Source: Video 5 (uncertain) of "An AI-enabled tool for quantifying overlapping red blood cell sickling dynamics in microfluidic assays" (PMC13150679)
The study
The authors film red blood cells from people with homozygous sickle cell disease in a two-layer microfluidic device, and build an image-analysis pipeline that segments the cells, classes each as healthy or sickled, and counts them over time at different cell densities and with or without the drug osivelotor.

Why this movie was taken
To follow cell shape while a gas mixture of 2% O2, 5% CO2 and N2 flows through the channel above the cells. Washed cells are in PBS with 1% BSA. This is a single panel of raw brightfield, 60x oil objective, with no fluorescent marker and no segmentation overlay. The camera recorded 4 frames per s; the paper analyses 0 to 120 s. The timing of this file is not confirmed: no clock or scale bar is visible, and about half the frames are duplicates.

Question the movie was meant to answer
Do the red cells change shape under low oxygen, which ones, when, and what fraction?

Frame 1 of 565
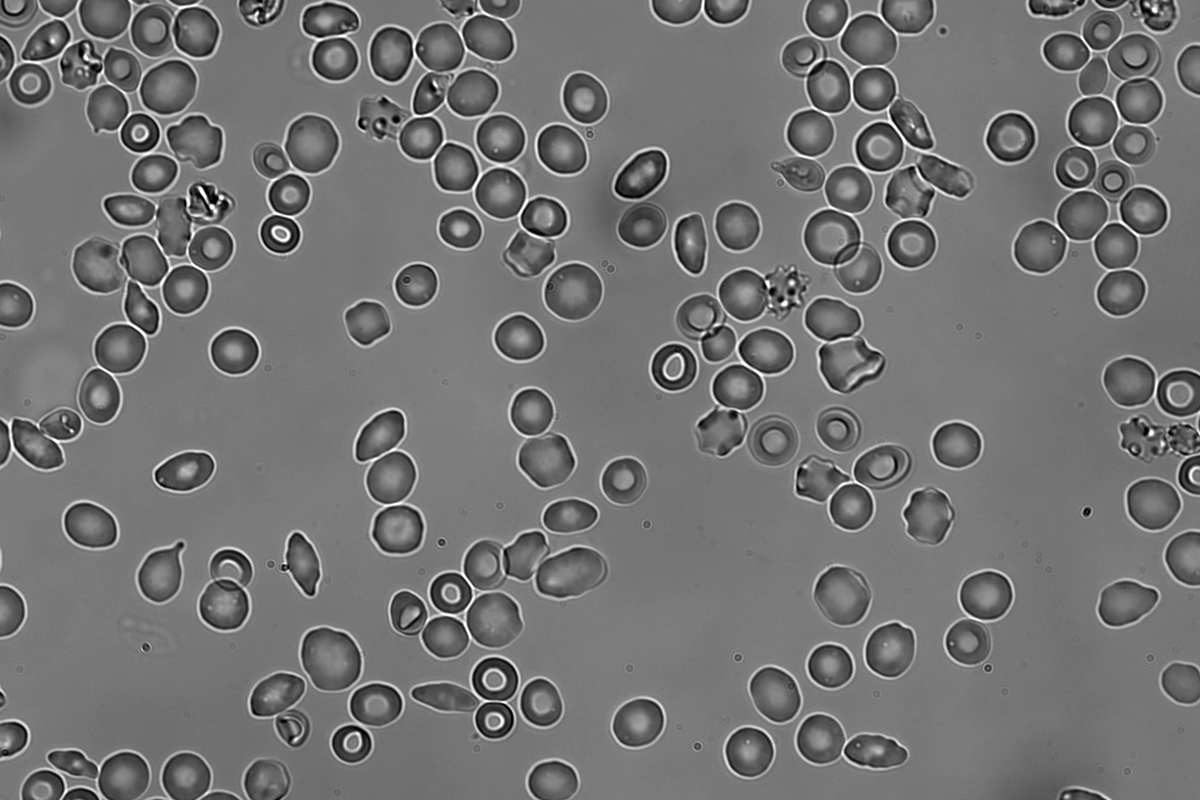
Most of these red cells are still in the relaxed, probably oxygenated state, so their membranes rather than haemoglobin fibres set their shape: the majority are smooth, round or slightly oval, many with an intact central dimple. Each cell is a flexible membrane and spectrin skeleton around concentrated haemoglobin S, with no nucleus. From other work, HbS that releases oxygen switches to its T state, exposing a site that accepts the β6 valine of a neighbouring molecule; fibres then nucleate after a delay that shortens steeply as haemoglobin concentration rises, and they stretch or crumple the cell from inside. The 2% O2 gas should draw oxygen out of the cells and test this. Osivelotor, if present, binds haemoglobin and holds it in the high-affinity R state, so fewer cells should sickle.

The population is already mixed. Target-like cells, a tailed teardrop and several slender, pointed cells lie among the discs; the pointed ones may be irreversibly sickled cells, whose skeletons keep that shape even when oxygenated. A few cells are spiky or have scalloped edges, which could be echinocytes made by washing, contact with the chamber or dehydration, or early polymer. A single frame cannot separate these, so only cells that change from here count as evidence of new sickling.

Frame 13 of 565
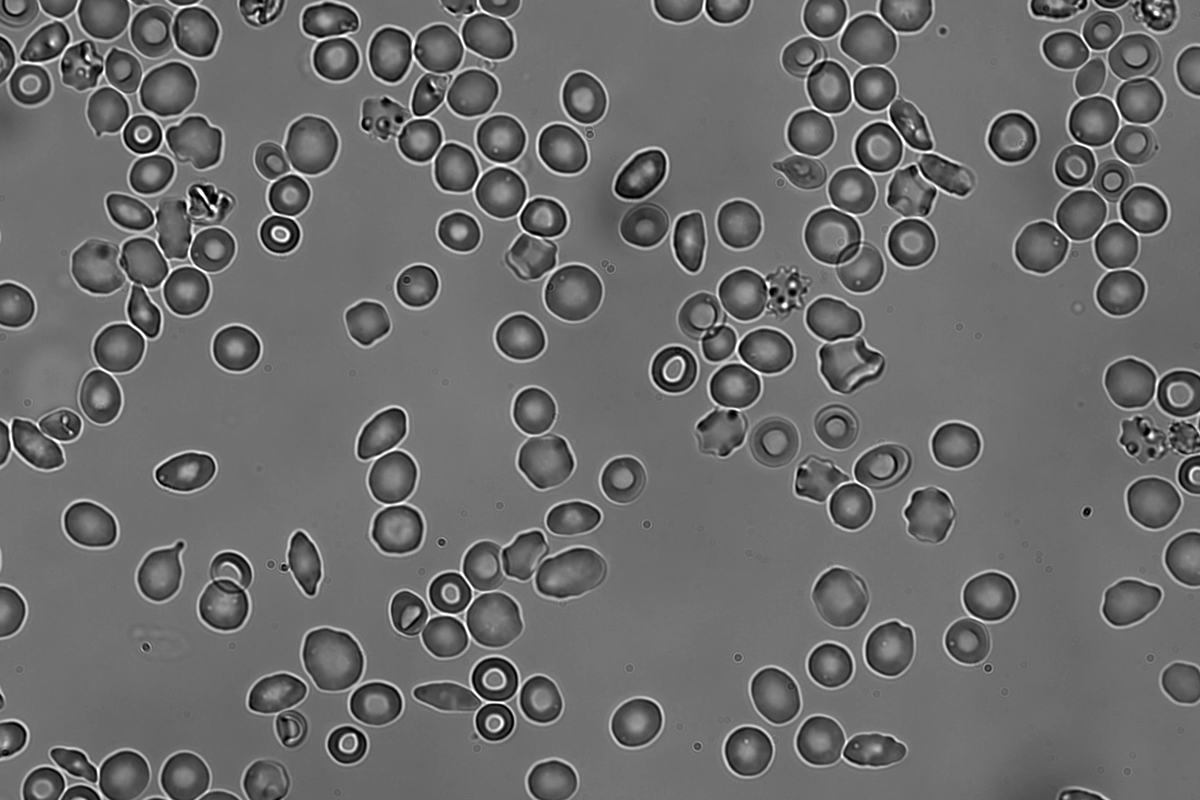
No cell has visibly begun to sickle. The discs keep their smooth outlines and dimples, and the cells only shift or rock slightly within their groups, as settled cells in quiet fluid would. HbS fibres therefore have not yet grown enough to push against any membrane, though this does not show that haemoglobin is still oxygenated. Gas must first cross into the cell channel and draw oxygen from the cells, and even deoxygenated HbS then passes through a nucleation delay with no sign in cell shape. At a nominal few seconds, the interval is too short to credit osivelotor with the lack of change.

The pointed, tailed and scalloped cells also hold their shapes. That weakens the idea that the scalloped ones were caught in rapid early polymerisation, and fits better with stable echinocytes or previously deformed skeletons. Slow polymer growth or fibres already at a plateau remain possible, so these cells belong in the starting count, not among new sickling events.

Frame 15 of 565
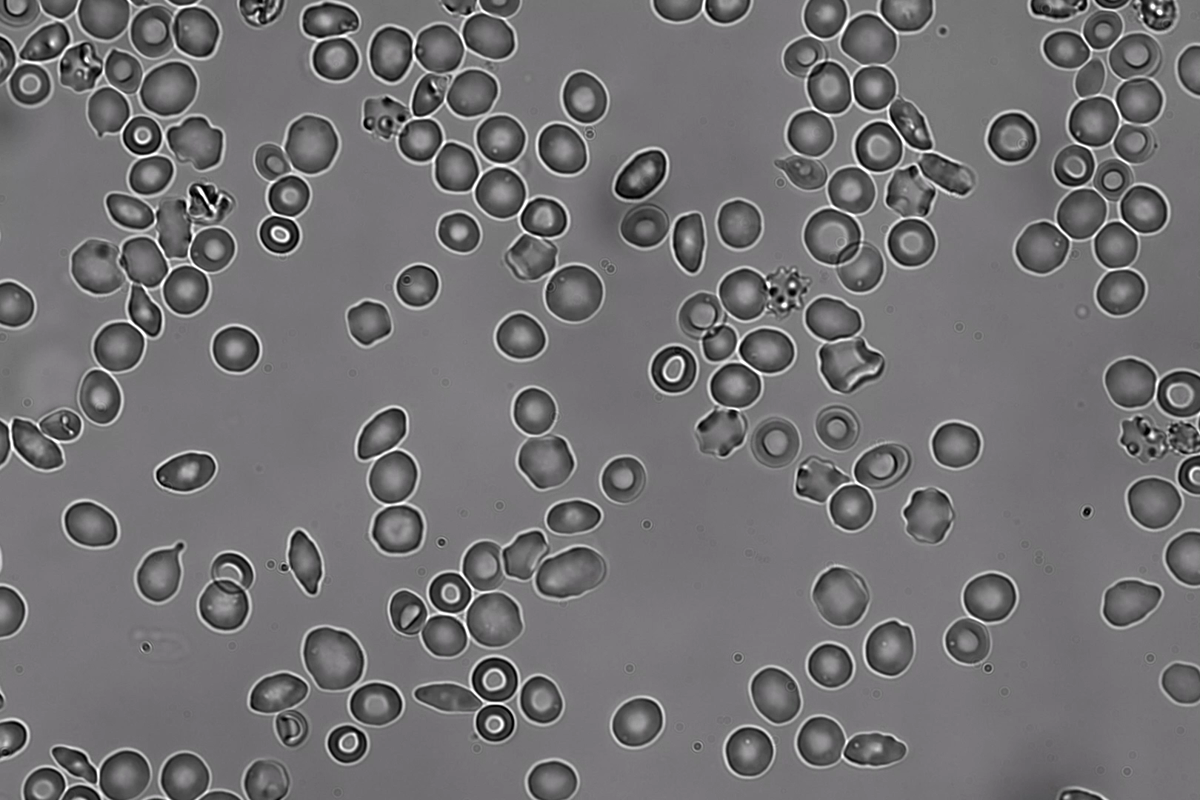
The cells did not visibly change over this interval, nominally half a second or less. The discs keep smooth rims and dimples, and none gains a point, a straight edge or a wrinkled surface, so no fibre bundle has begun to distort a membrane. The isolated angular cell and the scalloped cells differ only by slight rocking or turning, with the same lobes still present.

The faint shift in overall tone affects the cell-free medium as much as the cells, so it is an imaging or encoding change and not haemoglobin losing oxygen.

So short a stretch says little about oxygen or osivelotor: cells still holding oxygen, cells within the nucleation delay and drug-protected cells would all look like this. From other work, the delay varies steeply with HbS concentration, so if sickling comes, the cells should probably convert one by one, with the densest and fetal-haemoglobin-poor cells first.

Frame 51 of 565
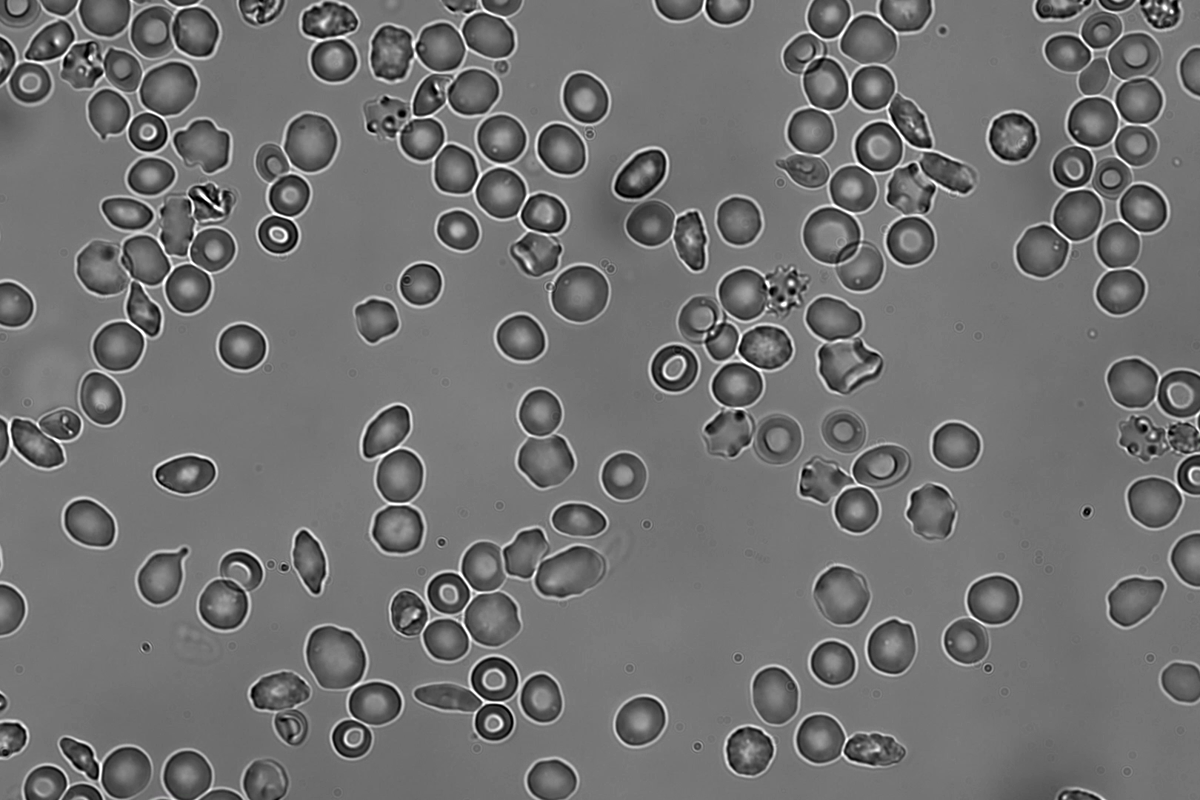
The first cells are sickling: HbS fibres have probably grown far enough in about ten cells to push on the membrane from inside. A few cells near the upper edge and a slender oval one near the lower edge roughen first. Toward the end, an isolated dimpled disc, a smooth cell in the central cluster and a round cell lower down turn mottled, with slightly jagged rims. Each changes abruptly after a quiet period, as expected from delayed nucleation followed by explosive growth. The grainy texture, without long points, suggests many small fibre domains, which in other work form when deoxygenation is fast.

Smooth cells touch the converted ones, so local oxygen alone cannot explain who goes first; haemoglobin concentration or fetal haemoglobin probably does. Some already pointed cells also roughen, so my earlier exclusion was too broad: an abnormal starting shape does not rule out new polymer. Most cells remain smooth, which neither proves nor excludes osivelotor.

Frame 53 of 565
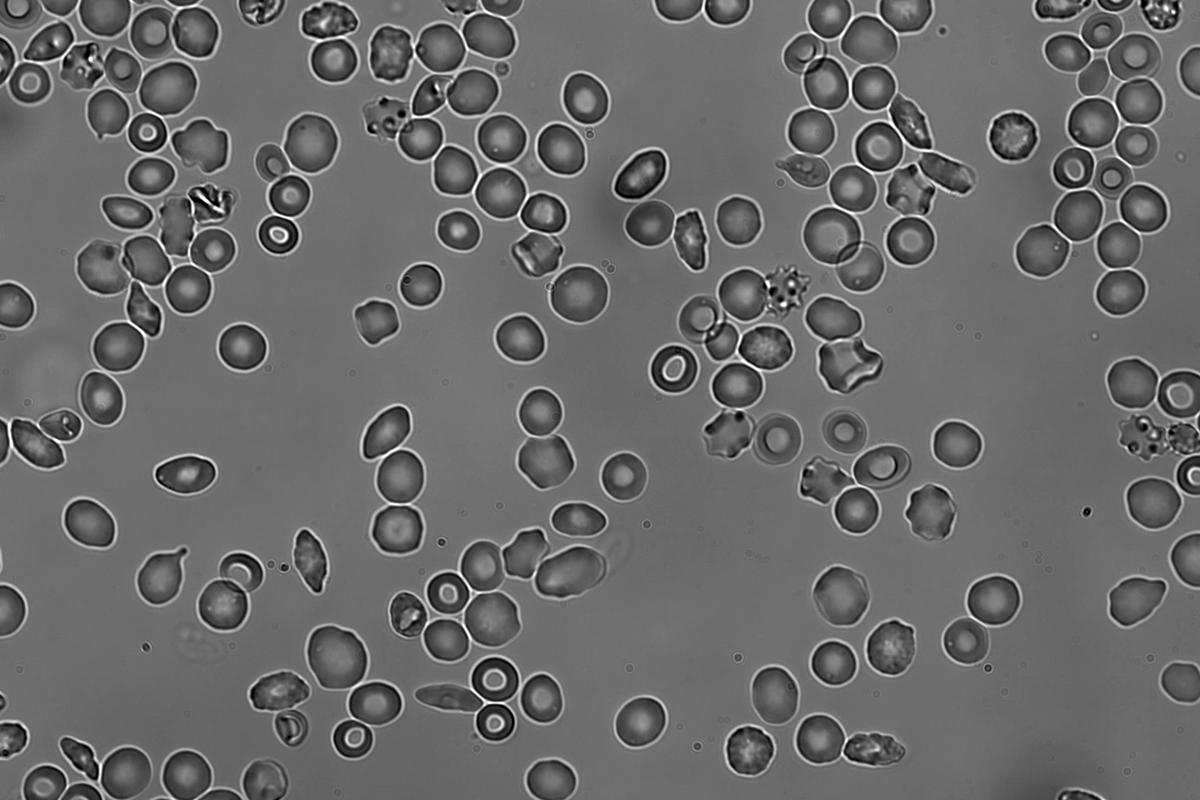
Two more cells sickle here: the slightly oval cell in the loose group low in the field, beside a smaller round cell, and the slender, pointed cell near the teardrop. In each, HbS polymer has probably just passed from an invisible amount to enough to scatter light and dent the membrane. The oval cell is still essentially smooth one recorded frame earlier, then grainy throughout with a finely scalloped rim, so the visible phase lasts a fraction of a second at the nominal rate. In other work, fibres seed new fibres on their own surfaces, so polymer mass rises almost exponentially after a long silent delay (PMC7003899). Graininess across the whole cell fits several domains, or one that spread faster than the camera sampled.

The oval cell keeps roughly its size and rounded form, and the pointed cell keeps its ends, so fibres have roughened both without drawing out a new sickle. Their smooth neighbours do not follow, which again suggests that each cell's own haemoglobin content sets its delay.

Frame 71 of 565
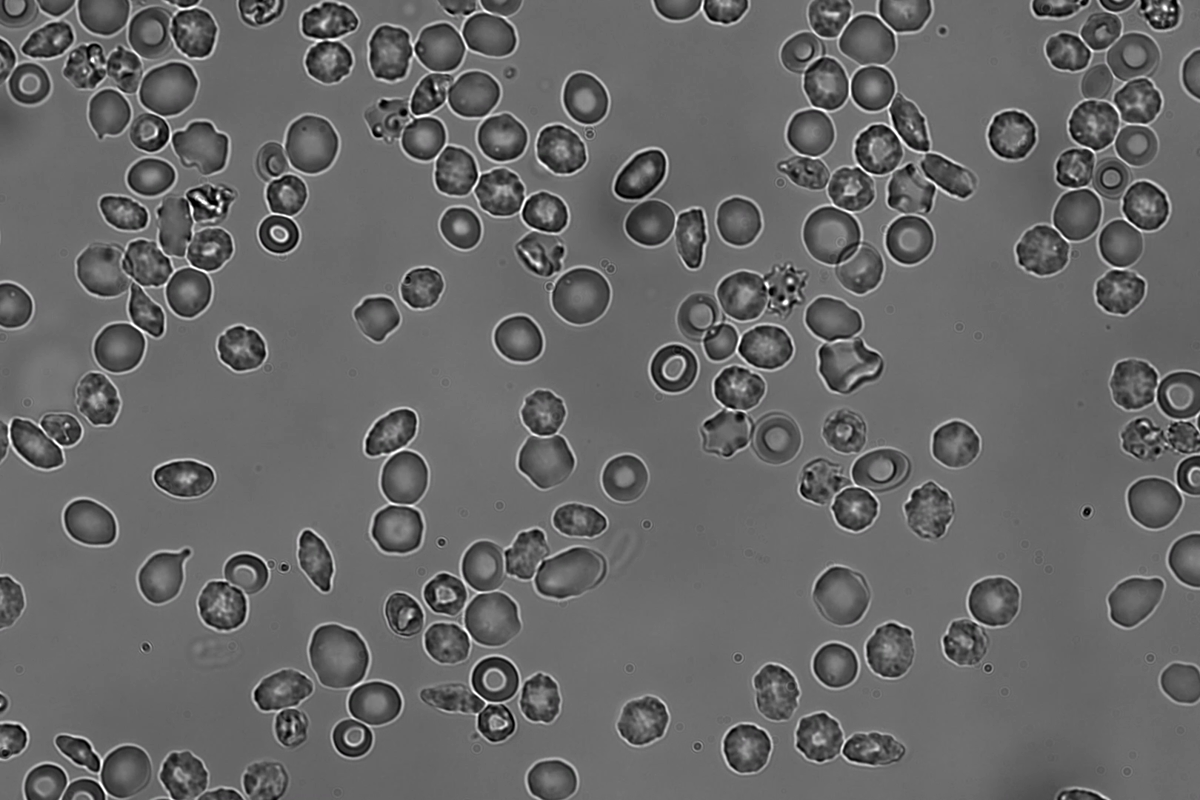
Sickling has become a wave: in several dozen more cells, HbS has probably outlasted its nucleation delay and polymerised, bringing the affected share to nearly half. The conversions are scattered across the field and staggered in time. The small oval cell between the central and lower central groups and a scalloped cell beyond it roughen within the first half second; an oval cell near the left edge and an isolated dimpled disc below the upper left group follow two to three nominal seconds later. A slender oval cell converts while the two cells stacked beneath it stay smooth. This looks like a spread of delay times among cells sharing similar oxygen, rather than a front of deoxygenation.

Most cells switch within a few frames, then keep almost the same texture and rounded outline, as if a fibre gel has set inside. A lemon-shaped cell mottles more gradually. Many large discs, several target-like cells and the teardrop remain smooth. The converted cells were darker on average before they changed but no smaller in outline, so haemoglobin content, rather than a cell's breadth, probably decides who goes early.

So much early sickling makes strong, uniform osivelotor protection less likely, though it cannot by itself exclude the drug.

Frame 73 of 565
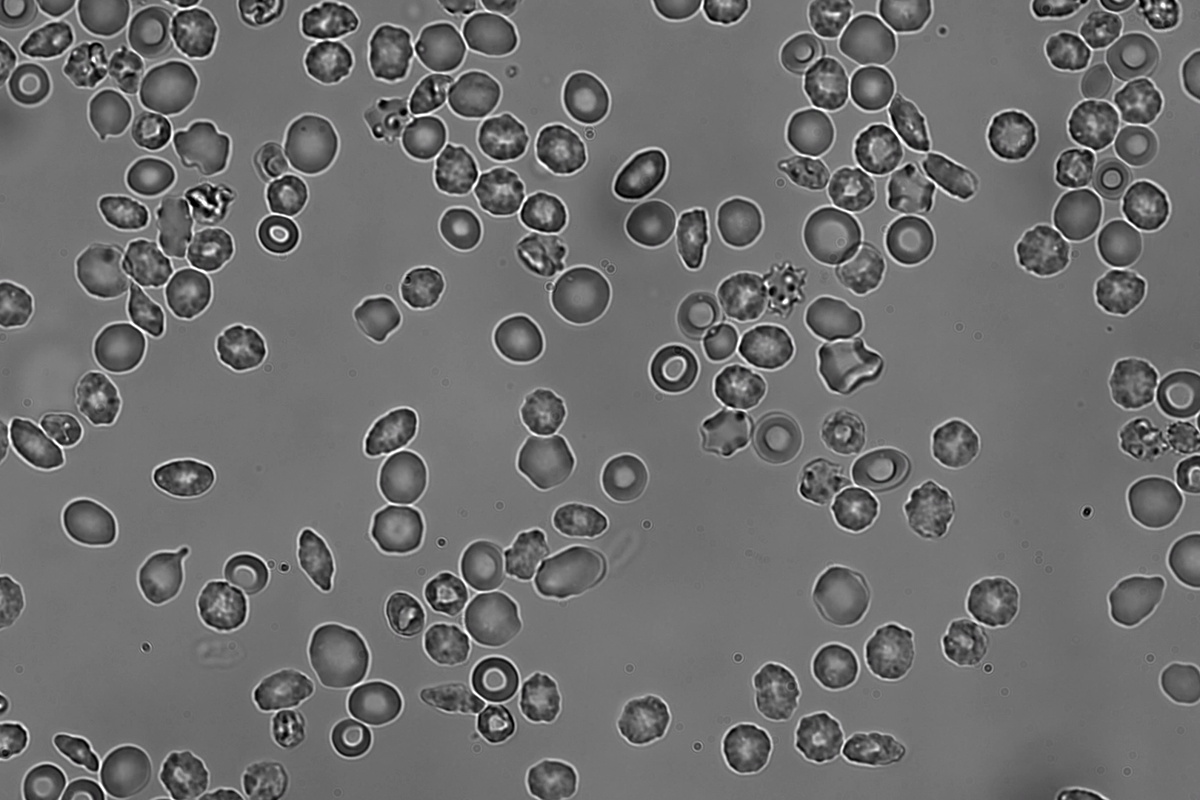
The sickling wave continues: over two recorded frames, HbS polymer probably becomes visible in about half a dozen more cells. A round cell in the upper central group shows the sequence best, starting with a faintly uneven surface, then turning blotchy, then grainy throughout with a scalloped rim. Its polymer therefore spreads or thickens over successive frames, as expected if existing fibres seed new ones, and the change is not quite instantaneous.

A cell at the left edge and one at the bottom edge, both smooth before, are now mottled, while a round cell in the left cluster shows only faint unevenness and may be at an earlier stage. The cell that partly overlaps a large disc also roughens, yet the disc stays smooth. Two cells this close should share nearly the same oxygen, so the pair strengthens the case that internal haemoglobin composition or concentration sets the delay. The new converts keep their rounded outlines, and cells that were already grainy hold their texture, with no sign of fibres melting.

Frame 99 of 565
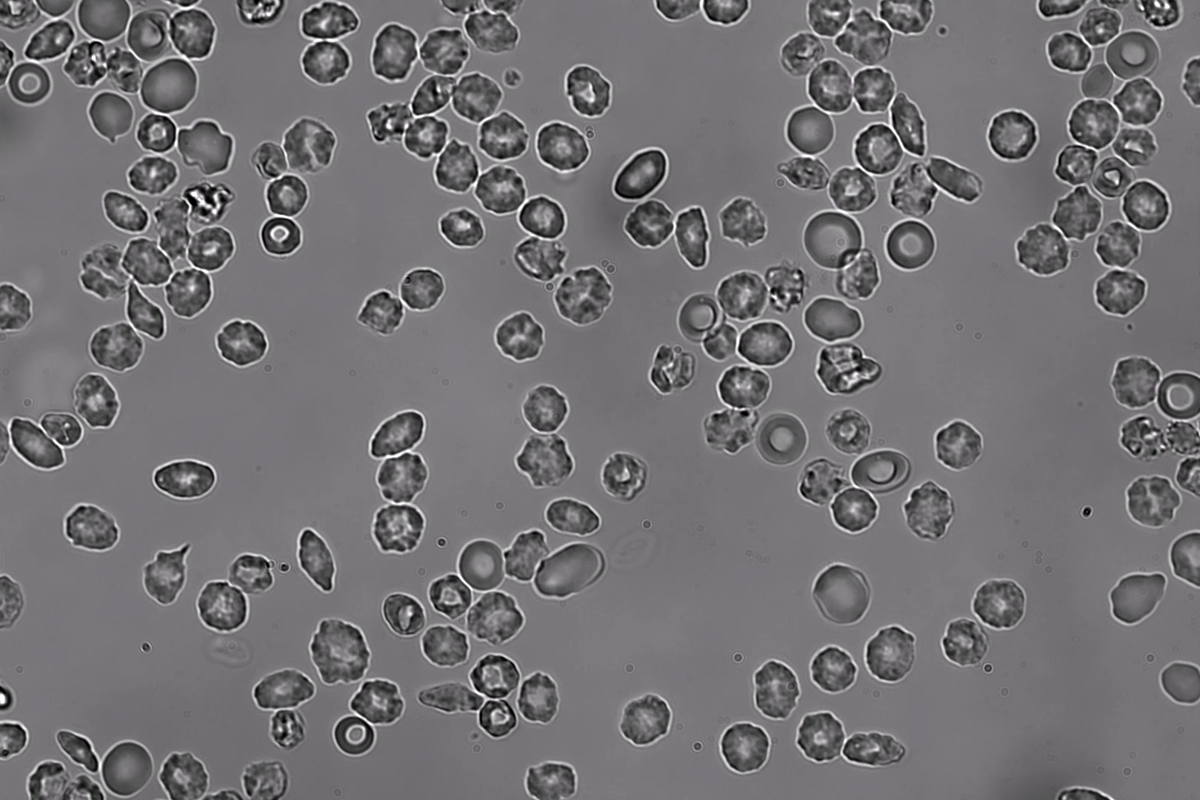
The sickling wave now reaches most of the population: dozens more cells roughen, bringing the affected share to very roughly four-fifths, probably as HbS polymerises in cells with longer delays. The teardrop and both cells stacked beneath the slender oval convert early, along with the isolated angular cell and a large disc low in the field. Two other large discs switch later. In the one beside the small folded cell at upper left, uneven patches appear first, then mottling throughout and a lobed rim. Late conversion fits more dilute haemoglobin, which buys delay rather than immunity.

Starting shape affects the result. The teardrop keeps its tail, while a thick-ringed target cell in the central group and the large angular cell nearby crumple into folds. The spiky cell above them also loses its separate bumps, so my earlier “stable echinocyte” reading was incomplete.

Some target cells and large discs remain smooth beside sickled neighbours, while other target cells have already converted, so a ringed shape is not itself protective. Low HbS concentration or more fetal haemoglobin could explain the resistance. Such widespread sickling argues further against strong, uniform osivelotor protection.

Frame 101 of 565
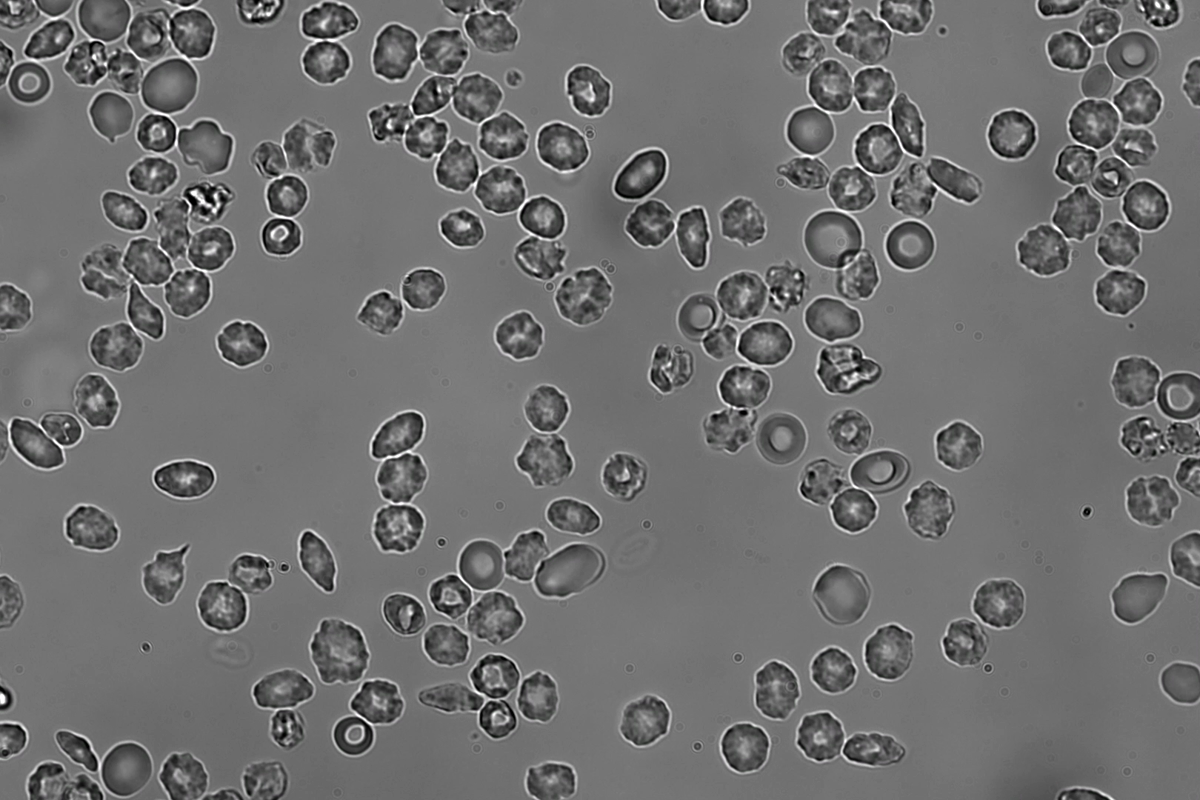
The sickling wave has slowed to isolated late conversions, while HbS polymer keeps reshaping at least one cell that has already converted. The large disc beside the small folded cell at upper left was mottled throughout at the start, with a bright line across it. That line now opens into a cleft and sets off a darker wedge on one side, so the cell is folding or buckling. Fibre domains probably kept growing after they became visible and pulled the thin, flexible disc unevenly. In this cell roughening and large-scale deformation are separate steps, unlike the many cells whose texture set almost at once.

In the cluster near the upper left edge, a ringed, nearly smooth cell becomes mottled, and a large cell at the right edge also seems to roughen, though it is partly out of view.

The remaining target cells and large discs stay smooth. So does the interior of the lobed cell near the folding disc, which shows that a scalloped outline alone does not mean polymer.

